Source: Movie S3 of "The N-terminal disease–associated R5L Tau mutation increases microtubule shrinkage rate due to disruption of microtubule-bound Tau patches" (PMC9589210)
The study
The authors rebuild microtubule growth and shrinkage from purified proteins on glass, with no cells, and compare normal (wild-type, WT) Tau with Tau carrying R5L, a mutation in the N-terminal projection domain linked to progressive supranuclear palsy. Tau is a microtubule-associated protein abundant in axons.

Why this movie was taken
It is the WT-Tau example from the single-molecule binding experiment; a companion movie shows R5L-Tau. Microtubules are grown at 37 °C from GMPCPP-stabilised seeds fixed to the coverslip, with 5 µM bovine brain tubulin and 750 nM unlabelled WT-Tau. A trace of Alexa 647-labelled WT-Tau (300 pM) is added so that single molecules can be seen. TIRF microscopy, one panel. Green should be the Alexa 488-labelled microtubules and seeds, and magenta the labelled Tau; the legend does not state the colours, so this is inferred from the methods. Most Tau in the sample is unlabelled and invisible. Tau was imaged at 10 frames per second, microtubules at 2 per second. No clock is printed. Scale bar 2 µm.

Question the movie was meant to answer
How do individual WT-Tau molecules behave on dynamic microtubules, in their movement and in how long they remain bound?

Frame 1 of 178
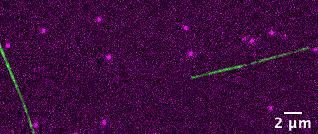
Tubulin dimers add to and leave the ends of microtubules growing from GMPCPP seeds, while Tau binds along the polymer. From other work, Tau's repeats lie along the protofilament ridge and tether tubulin dimers across their longitudinal interfaces, favouring assembly, and a molecule may engage through all its repeats or just one (PMC10873104). The projection domain, where R5L lies, extends away from the surface. Each contact is weak, so a Tau molecule can diffuse along the lattice or let go. Only about one Tau in 2,500 is labelled, so a visible molecule reports on a lattice that also carries many unseen neighbours. The experiment asks whether single WT molecules stay put, diffuse or dissociate, and how quickly.

At the start, one microtubule about 13 µm long lies almost entirely in view, and part of another crosses the edge of the field. The first has a brighter stretch and a dimmer one of roughly 7 µm, separated by a short gap, just under 1 µm, where tubulin signal is weakest. The gap is probably the seed, because in the study's growth movie the seed is a similar short break in the tubulin signal with grown lattice on both sides; both stretches would then be lattice grown from it. No labelled Tau clearly sits on either lattice. About a dozen spots lie away from or just beside the microtubules, probably Tau stuck to the glass, since freely diffusing molecules would blur. One lies just beyond the dim end, with no clear sign of tip binding.

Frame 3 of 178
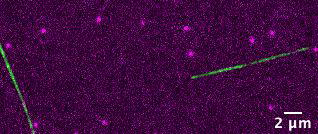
Individual labelled Tau molecules are arriving and leaving, but so far clearly only on the glass. One spot lying between the two microtubules persists into frame 2 and is gone by frame 3, with no spot nearby that it could have moved to. This abrupt loss fits a single molecule detaching, or its one dye bleaching or blinking, and the movie cannot separate these. A fainter spot appears elsewhere on bare glass in frame 3, probably a molecule newly landed from solution. Most other spots hold their positions, which supports the idea that they are stuck to the surface.

On the microtubule at the field's edge, a pale patch appears partway along the lattice in frame 3. It could be a labelled Tau binding, but it is weak and seen only once, so it needs to persist to count. Neither microtubule measurably changes length. If consecutive frames are 0.1 s apart, growth would add only nanometres, so this says nothing about whether the tips are growing.

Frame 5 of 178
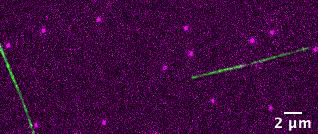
Labelled Tau keeps exchanging between solution and glass, while binding to the lattice remains unproven. The faint molecule that appeared on bare glass in frame 3 is gone by frame 4, so it touched down only briefly rather than settling. Two others arrive: one below the fully visible microtubule in frame 4, still in place in frame 5, and one beyond its bright end, a faint smear in frame 4 that becomes a compact spot in frame 5, probably as the molecule stops moving. A weak signal beside the first lasts a single frame. These contacts are with glass and say nothing about Tau's affinity for tubulin.

The pale patch on the edge microtubule did not persist, so it was either a very short binding event or noise. A similar patch now appears on the other microtubule, near where the bright and dim stretches meet. It could be Tau landing there, but needs the same test of persistence. Neither microtubule measurably changes length.

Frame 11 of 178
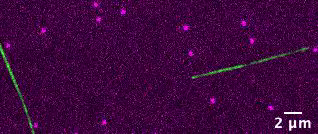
A labelled Tau molecule now makes the first convincing contact with a microtubule, and a very short one. In frame 6 a compact spot, about as bright as the molecules on glass, sits on the dim stretch a little over 1 µm beyond its junction with the bright stretch, and by frame 7 it is gone. If frames are 0.1 s apart, it probably stayed bound for only about that long, as expected if each lattice contact is weak. Bleaching or a chance landing on glass beneath the microtubule could look the same, and one frame cannot show diffusion. The pale patch of frame 5 did not persist, and lies too far away for normal lattice diffusion to link the two.

Exchange with glass continues. Two earlier spots disappear, several new ones arrive, and some last only one or two frames while others stay. Neither microtubule measurably changes length.

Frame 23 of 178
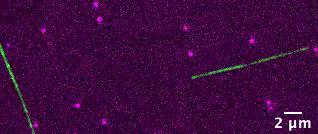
No labelled Tau clearly binds either microtubule in this interval, although a contact as brief as the one in frame 6 could be missed. With so few labelled molecules among the 750 nM unlabelled Tau, a quiet second says little about how much Tau occupies the lattice.

Tau on the glass keeps turning over. Three molecules present at frame 11 are gone by frame 15, one dimming before it vanishes. Four others touch down and are gone within one or two frames. Two more land around frame 20 and remain, one beside an already settled molecule. Most of the original molecules stay put, though one repeatedly dims and recovers, probably from dye blinking or movement of a tethered molecule in the evanescent field.

This survival shows that the dye usually outlasts a single frame, making bleaching a less likely explanation for frame 6 and favouring rapid dissociation. Neither microtubule measurably changes length.

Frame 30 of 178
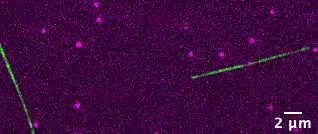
Tau may be touching the lattice again, but briefly and without proof. In frame 30 a pale patch with labelled-Tau signal sits on the dim stretch, a little over half a micron beyond its junction with the bright stretch. A weaker hint lies nearby in frame 28, but frame 29 shows no clear spot joining them, so this could be separate short contacts, one dim molecule or noise. It is fainter than molecules on glass and must persist to count.

On the glass, the molecule near the edge microtubule is gone by frame 24. One of the close pair below the other microtubule is lost by frame 29, and another by frame 30. New molecules settle by frames 27 and 29, and another appears in frame 30, while some contacts last one frame. Losses and arrivals are scattered, as expected for independent molecules detaching, bleaching or landing. Neither microtubule measurably changes length.

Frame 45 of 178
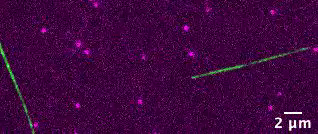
Labelled Tau may return once to the same place on the lattice, though this remains unproven. The pale patch of frame 30, just beyond the bright stretch, is gone by the next frame, and a somewhat stronger and more diffuse one appears at the same site in frame 35 and lasts that frame only. Separate brief bindings or one blinking molecule could explain this. However, the tubulin signal is weakest here, so Tau background or a molecule on the glass beneath would also stand out; that weakens frame 30 as evidence of binding. No molecule can be followed moving along the lattice.

On the glass, the two molecules nearest this microtubule are lost by frame 33, and another farther away by frame 37. Partners appear beside settled molecules at frames 40 and 43 but are gone by the next views. Five more spots appear by frame 45, all off the lattice, as scattered, independent landings would give. Neither microtubule measurably changes length.

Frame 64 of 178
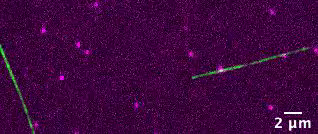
Labelled Tau now begins to visit both lattices repeatedly, the best evidence for binding since frame 6. On the edge microtubule a spot as bright as molecules on glass sits squarely on-axis in frame 56 and is gone at 57. A fainter one follows in frame 59, and another bright one in frame 60, which fades to a weak patch by 61. If frames are 0.1 s apart, each stayed only 0.1 to 0.2 s. The three sites are about 0.8 and 2.8 µm apart, so these are probably separate molecules rather than one diffusing.

On the fully visible microtubule a molecule appears faintly in frame 62 on the bright stretch, about 3 µm from its free end, and is bright in 63 and 64, close to the axis. A second arrives in frames 63 to 64 on the dim stretch, just under 3 µm from its tip, but to one side of the axis, so it may be on glass. They are over 7 µm apart and must be separate. How long they stay needs later frames.

On the glass, several molecules vanish by frames 48 to 51, and later arrivals mostly leave within a few frames. Neither microtubule measurably changes length.

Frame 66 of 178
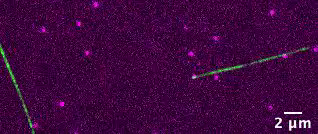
The two Tau molecules on the fully visible microtubule now differ in how long they stay. The brighter one, on the bright stretch, is gone by frame 65. It was absent at frame 61, so if frames are 0.1 s apart it lasted under about 0.4 s, by detaching or by dye loss. The weaker one, on the dim stretch, stays through frame 66 and looks brighter, without measurable movement along the lattice. This is the longest lattice contact so far, at least about 0.2 s, and argues against fast diffusion for this molecule. It lies slightly to one side of the axis, so attachment to glass is still possible.

At frame 66 Tau signal appears at the free end of the bright stretch, perhaps a new binding event. Another spot lands about 0.5 µm beside the lattice, probably on glass.

Elsewhere on glass, three molecules vanish and three appear. One pair of sites is about 3 µm apart, so a hop through solution is possible, but separate loss and landing explains it equally well. Neither microtubule measurably changes length.

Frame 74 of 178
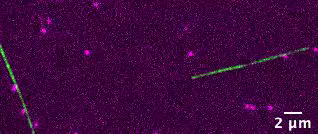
Tau makes its clearest on-axis lattice contact so far: a bright spot sits squarely on the edge microtubule in frames 70 and 71, absent at 69 and gone by 73. If frames are 0.1 s apart, it stayed bound for roughly 0.2 to 0.3 s, as weak, reversible contacts would give. In frame 71 the spot is stretched along the lattice, almost twice as long as it is wide, and its centre has shifted by about 0.15 µm. Spots on glass are round, so this is a first hint that the molecule diffuses along the polymer during the exposure. Dye loss could also end the contact. Another spot appears almost 4 µm farther along by frame 73, too far for ordinary diffusion, and a brighter third by frame 74. Both lie about 0.3 µm off the axis, so they may be on glass.

The molecule on the other microtubule's dim stretch has lasted about 1 s without moving. This could be static lattice binding, but immobility and an off-axis position also fit glass, so I would give it less weight as lattice evidence than before. The signal at the free end of the bright stretch was gone by frame 67. Turnover on glass continues, and neither microtubule measurably changes length.

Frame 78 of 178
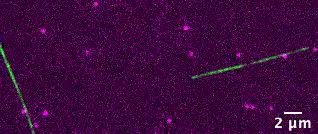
Tau near the edge microtubule turns over while a neighbour stays put, as expected for molecules that attach and release independently. Of the two spots beside this lattice, about 3 µm apart, one remains bright through frame 76, falls to a faint trace at frame 77 and is gone at 78, without drifting along the polymer first. If frames are 0.1 s apart, it lasted 0.3 to 0.4 s. Such a sharp loss fits detachment or single-step bleaching partway through the frame 77 exposure. The other survives through frame 78.

Both lie off-axis on the same side, and the molecule on the other microtubule's dim stretch, now present for about 1.5 s, is shifted roughly the same way. A slight channel misalignment might explain this, but the contacts at frames 56 to 61 and 70 on this lattice, and at 66 on the other, lie squarely on-axis, which argues against a fixed shift and favours glass for all three.

Glass exchange continues: one molecule touches down in frames 75 and 76, three more appear at frame 78, clearly off the lattice, and another dims and recovers. Neither microtubule measurably changes length.

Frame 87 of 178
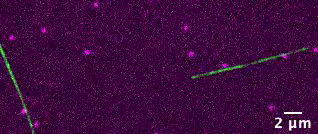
Tau makes two more brief on-axis lattice contacts, one on each microtubule. In frame 83 a pale spot lies directly on the edge microtubule, absent at 81 and gone by 84. In frame 85 another sits on the bright stretch just before the junction, absent at 84 and gone by 87. If frames are 0.1 s apart, each lasted under about 0.3 s. With frames 6 and 70, they probably show rapid, reversible binding, though both are faint and dye loss remains possible.

By frame 87 a brighter spot appears beside the bright stretch, about 1.6 µm from the frame 85 site, too far for ordinary lattice diffusion in 0.2 s. It lies off-axis on the opposite side from the long-lived molecule by the dim stretch, so one channel shift cannot explain both, and glass attachment regains weight. That molecule has remained for about 2.3 s without measurable travel.

Several molecules on glass vanish, including both members of the close pair, one after the other. Neither microtubule measurably changes length.

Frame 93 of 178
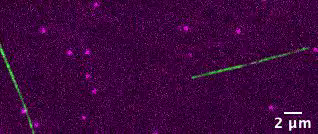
The long-lived Tau beside the dim stretch finally goes: it weakens in frame 88 and is gone by 89, without moving along the polymer. If frames are 0.1 s apart, it stayed about 2.6 s, far longer than any clear on-axis contact. It could be an unusually stable lattice attachment, but it held about 0.2 µm to one side of the axis throughout, so a molecule on glass that detached or bleached is more likely. The off-axis molecule beside the bright stretch lasts through frame 91 and is gone by 92, also without drifting, after about 0.5 s.

In frame 91 a pale spot sits on-axis on the bright stretch, close to the frame 85 site, and lasts that frame only. The off-axis molecule is still there, so this is a separate contact, probably another brief binding.

The two molecules beside the edge microtubule remain. On glass, two others are lost by frame 89, some arrivals last one frame, and three new spots appear together at frame 93, probably by chance. Neither microtubule measurably changes length.

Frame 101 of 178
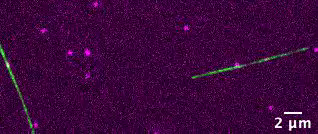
Tau keeps landing on or just beside the lattice, but only one contact in this interval sits squarely on it. In frame 101 a spot lies on-axis on the edge microtubule, probably a new binding that must persist to say more. Two sharper spots lie beside the other microtubule. The first, on the dim stretch about 2 µm beyond the junction, appears faintly in frame 95, holds its place through 97, weakens at 98 and is gone at 99, so if frames are 0.1 s apart it stayed about 0.3 to 0.4 s. The second, on the bright stretch near the junction, appears in frame 99 and remains at 101. They are almost 3 µm apart, so this is a separate arrival rather than the first molecule diffusing. Each lies about 0.2 µm off-axis, on opposite sides, and neither moves or stretches along the polymer, so both are probably on glass. A faint on-axis patch about 0.5 µm from the first site in frame 101 is unproven.

One off-axis molecule beside the edge microtubule is lost by frame 100. On glass, one molecule appears to shift about 0.6 µm between frames 94 and 96, then vanishes by 98: a hop, or loss and a new landing. Neither microtubule measurably changes length.

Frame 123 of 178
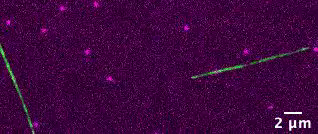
Tau keeps making fleeting contacts with the lattice. The on-axis spot on the edge microtubule at frame 101 is already gone at 102, so if frames are 0.1 s apart it lasted about 0.1 s. The off-axis spot near the junction ends after frame 104, about 0.6 s in all, without moving. The faint patch near the frame 96 site also goes, so it remains unproven as rebinding.

On the edge microtubule a weak, stretched patch appears in frame 110, a clearer spot where this lattice leaves the field in 113 and 114, and another a little over 1 µm from the steady off-axis molecule in 115 only. In frame 122 a spot lies on-axis on the bright stretch, a little under 3 µm from its free end, spread along the lattice and dimmer by 123. It is about half a micron from the frame 64 site, so it does not establish a preferred site.

On glass, two molecules of a three-spot cluster are lost by frames 105 and 116, while the third stays put. The molecule beside the edge microtubule has been in place since frame 1, about half a micron off-axis, so its steadiness resembles glass attachment. Three new spots present by frame 123 lie well off the lattice. Neither microtubule measurably changes length.

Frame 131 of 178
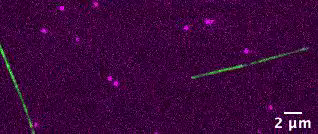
Labelled Tau again lets go of the lattice quickly. The on-axis contact on the bright stretch, already fading at frame 123, is gone by 124, so it fits the earlier brief, reversible contacts. On the edge microtubule a faint patch lies on-axis in frame 124, about 1.3 µm from the steady off-axis molecule. In frame 125 a stronger spot, stretched along the lattice, lies over 1 µm farther up the polymer, and both are gone by 126. If frames are 0.1 s apart, that gap is large for ordinary diffusion, so these are probably two visits, and the stretching hints that the second molecule moved during its exposure. The off-axis molecule has now stayed about 13 s, like Tau on glass.

Just beyond the dim tip, one molecule disappears by frame 126 and another appears about 1 µm away, leaving by 130. A hop is possible, but the second lies roughly 0.7 µm from the tip, so it is not evidence of end binding.

On glass, two settled molecules are lost. Of three landings seen at frame 128, two last that frame only, and the third site becomes brighter and elongated at 130, probably from a second landing beside it. Neither microtubule measurably changes length.

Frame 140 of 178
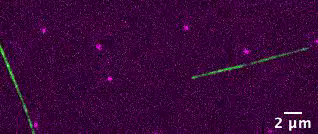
No labelled Tau clearly binds either microtubule during this interval. If frames are 0.1 s apart, the gap is about 0.9 s. With so little of the Tau labelled, it doesn't mean the lattices are empty.

Tau on the glass continues to turn over. Three molecules are gone by frame 133, and the elongated signal weakens and is lost by about 134, without showing whether it was one molecule or two. One of the close pair between the microtubules disappears by 135 while its neighbour stays, as independent detachment or bleaching would give. A spot returns at 135 within about 0.3 µm of a site vacated by 133, which could be dye blinking or a new landing. It is gone by 137, when another appears nearly 3 µm away and remains. A hop is possible, but unproven.

The molecule beside the edge microtubule has stayed about 14 s. The arrival near the dim tip at frame 140 lies about 1 µm away, so it isn't end binding. Neither microtubule measurably changes length.

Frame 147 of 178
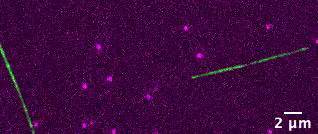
Labelled Tau probably makes one more fleeting contact with the edge microtubule. In frames 144 and 145 a pale patch lies on-axis where this lattice leaves the field, absent at 143 and gone by 146. If frames are 0.1 s apart, it stayed about 0.2 s, which fits the earlier weak, reversible contacts. In 145 it is stretched along the lattice, which could be diffusion during the exposure, but it is cut off by the field edge, so its true shape and any travel are uncertain. The molecule beside the same microtubule has stayed over 14 s, widening the contrast with the brief on-axis contacts.

On glass, a molecule present at frames 141 and 142 is gone at 143, when another lands over 6 µm away, so they are almost certainly different molecules. Two settled molecules are lost by 145. One that landed at 141 dims, recovers at 145 beside two newcomers, then vanishes at 146. Three more appear at 147, all off the lattice. The spot beyond the dim tip remains about 1 µm away, and neither microtubule measurably changes length.

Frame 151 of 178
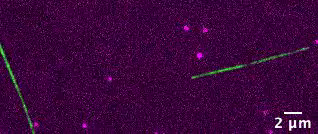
No labelled Tau clearly binds either lattice in these 0.4 s (if frames are 0.1 s apart), while Tau on the glass is lost unusually fast. Three molecules seen at frame 147 are gone by 148 and three more by 149, at widely separated sites. One of the second group dims in 148 before vanishing, perhaps because it left or bleached partway through that exposure. Neighbouring molecules stay bright throughout, so a focus or illumination change is unlikely to explain the losses, and independent detachment or bleaching could cluster like this by chance.

Arrivals are fewer. One molecule touches glass between the microtubules in frame 149 and is gone by 150, almost 3 µm from the nearest site vacated in that frame, so a hop is unlikely. A clear spot and a faint one appear at 151, both off the lattice.

The molecule beside the edge microtubule has now stayed about 15 s. Neither microtubule measurably changes length.

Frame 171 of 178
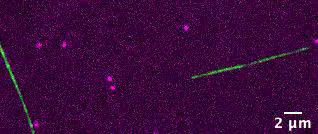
Labelled Tau returns to both lattices, and on the edge microtubule it gives the movie's best sign of movement so far. A spot lies on-axis on the edge microtubule in frame 168, a second about 0.4 µm away in 169, and in 170 the signal is stretched over more than 1 µm of lattice, with its brightest point at the far end, before it is gone at 171. If frames are 0.1 s apart, one molecule diffusing back and forth for about 0.3 s would look like this. Two or three molecules landing close together could also, especially as another faint patch appears about 2 µm away in 170.

Other visits are short and compact. One molecule sits on the dim stretch in frame 152 only. Another sits on-axis at the dim tip in frames 156 to 158, the first clear contact there; the molecule beyond that tip is present throughout, so they are different, and one event cannot show a preference for the end. A bright spot lies on the edge microtubule in 162 and fades in 163. A spot beside the junction at 168 is half a micron off-axis, so probably on glass.

The molecule beside the edge microtubule has stayed about 17 s. On the glass, the bright molecule near the bright end is lost by 161, while another lands beside a settled neighbour by 171. Neither microtubule measurably changes length.

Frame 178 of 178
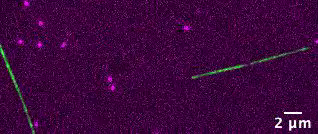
No labelled Tau clearly binds either lattice in these last 0.7 s (if frames are 0.1 s apart), while arrivals on glass outnumber losses. One molecule settles by frame 173 and two more by 176, beside the two already in that area, and all three stay to the end. Fainter contacts in frames 172 and 175 do not persist. One settled molecule dims in 172 and recovers by 173 without moving, probably dye blinking. The molecule beside the edge microtubule has stayed for the whole movie, almost 18 s, without clear loss of signal.

Across the movie, labelled Tau made about two dozen on-axis contacts, none longer than about 0.3 s. Landings per area were about nine times denser on the lattice than on distant glass, so most are real binding. Most showed no clear travel, but a few were stretched along the lattice, most clearly at frame 170, as fast diffusion would give. That favours rapid, reversible binding with some diffusion, though two microtubules cannot give a reliable dwell time or show what R5L changes.

The tips stay in place to within about 0.05 µm, whereas growth at about 0.8 µm per minute, as in the study's WT-Tau growth movie, would add about 0.24 µm. Tubulin signal also shows no steady fading or brightness-dependent flicker, so one microtubule image may have been repeated, and the unchanged length may say nothing about growth.

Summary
Tubulin dimers add to and leave microtubule ends while Tau binds along the lattice through many weak contacts, so each molecule can detach, diffuse or stay. Only about 1 Tau in 2,500 was labelled here. If frames are 0.1 s apart, labelled Tau made about two dozen on-axis contacts, each lasting one to three frames. Among the clearest are 0.5 s (frame 6), 5.5 and 5.9 s (56, 60), 6.1 to 6.3 s (62 to 64), 6.9 to 7.0 s (70, 71), 8.1 to 8.2 s (82, 83), 15.1 s (152), 15.5 to 15.7 s (156 to 158, at the dim tip), 16.1 to 16.2 s (162, 163) and 16.7 to 16.9 s (168 to 170). Landings were about nine times denser per area on the lattice than on distant glass, so most are real binding.

Many labelled molecules landed on glass, where some left within frames and others stayed for seconds. The molecule beside the edge microtubule stayed for all 178 frames, about half a micron off-axis. Neither microtubule measurably changed length in about 18 s, but the microtubule image may be a repeated still, so this may not report on growth.

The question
The movie answers this partly. Labelled WT-Tau binds singly and briefly, for about 0.1 to 0.3 s. The longer stays near the lattice (frames 63 to 88, 72 to 100, and 99 to 104) were immobile and about 0.2 to 0.3 µm off-axis, so they were probably on glass. On movement, most contacts were too short to follow, but some were stretched along the lattice (frames 71 and 125), and at 168 to 170 the signal shifted about 0.4 µm and then spread over more than 1 µm, as fast diffusion would give. Neighbouring arrivals could mimic this. The events are too few for a diffusion coefficient, and contacts near one frame long make any dwell time depend on the frame rate. In the R5L companion movie on-axis contacts are also mostly one or a few frames long, so these two examples alone show no obvious difference.

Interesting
1. Tau signal appeared twice (frames 30 and 35) in the short gap of weak tubulin signal, which is probably the GMPCPP seed, while most contacts fell on the stretches outside it. In other work Tau binds GMPCPP microtubules less, and not cooperatively (PMC13619133). Confidence in a real preference here is low, because the gap is short and background shows more easily there. Mapping contacts on many microtubules with separately labelled seeds would test it.

2. Several on-axis spots were longer along the lattice than across it, whereas spots on glass were round. Diffusion within one exposure could do this, as could close double landings or image compression near the bright microtubule. Confidence is moderate. Faster imaging, with less frequent landings, would separate these.

3. Off-axis Tau often stayed for seconds, so bleaching alone doesn't explain the short lattice visits. In other work, with different Tau and conditions, single Tau dwelt on microtubules for about 1.9 s (PMC5902456). Crowding by 750 nM unlabelled Tau might shorten visits here. Confidence is high for the contrast with glass and low for crowding. Varying unlabelled Tau at fixed labelled Tau, with bleaching controls, would test it.

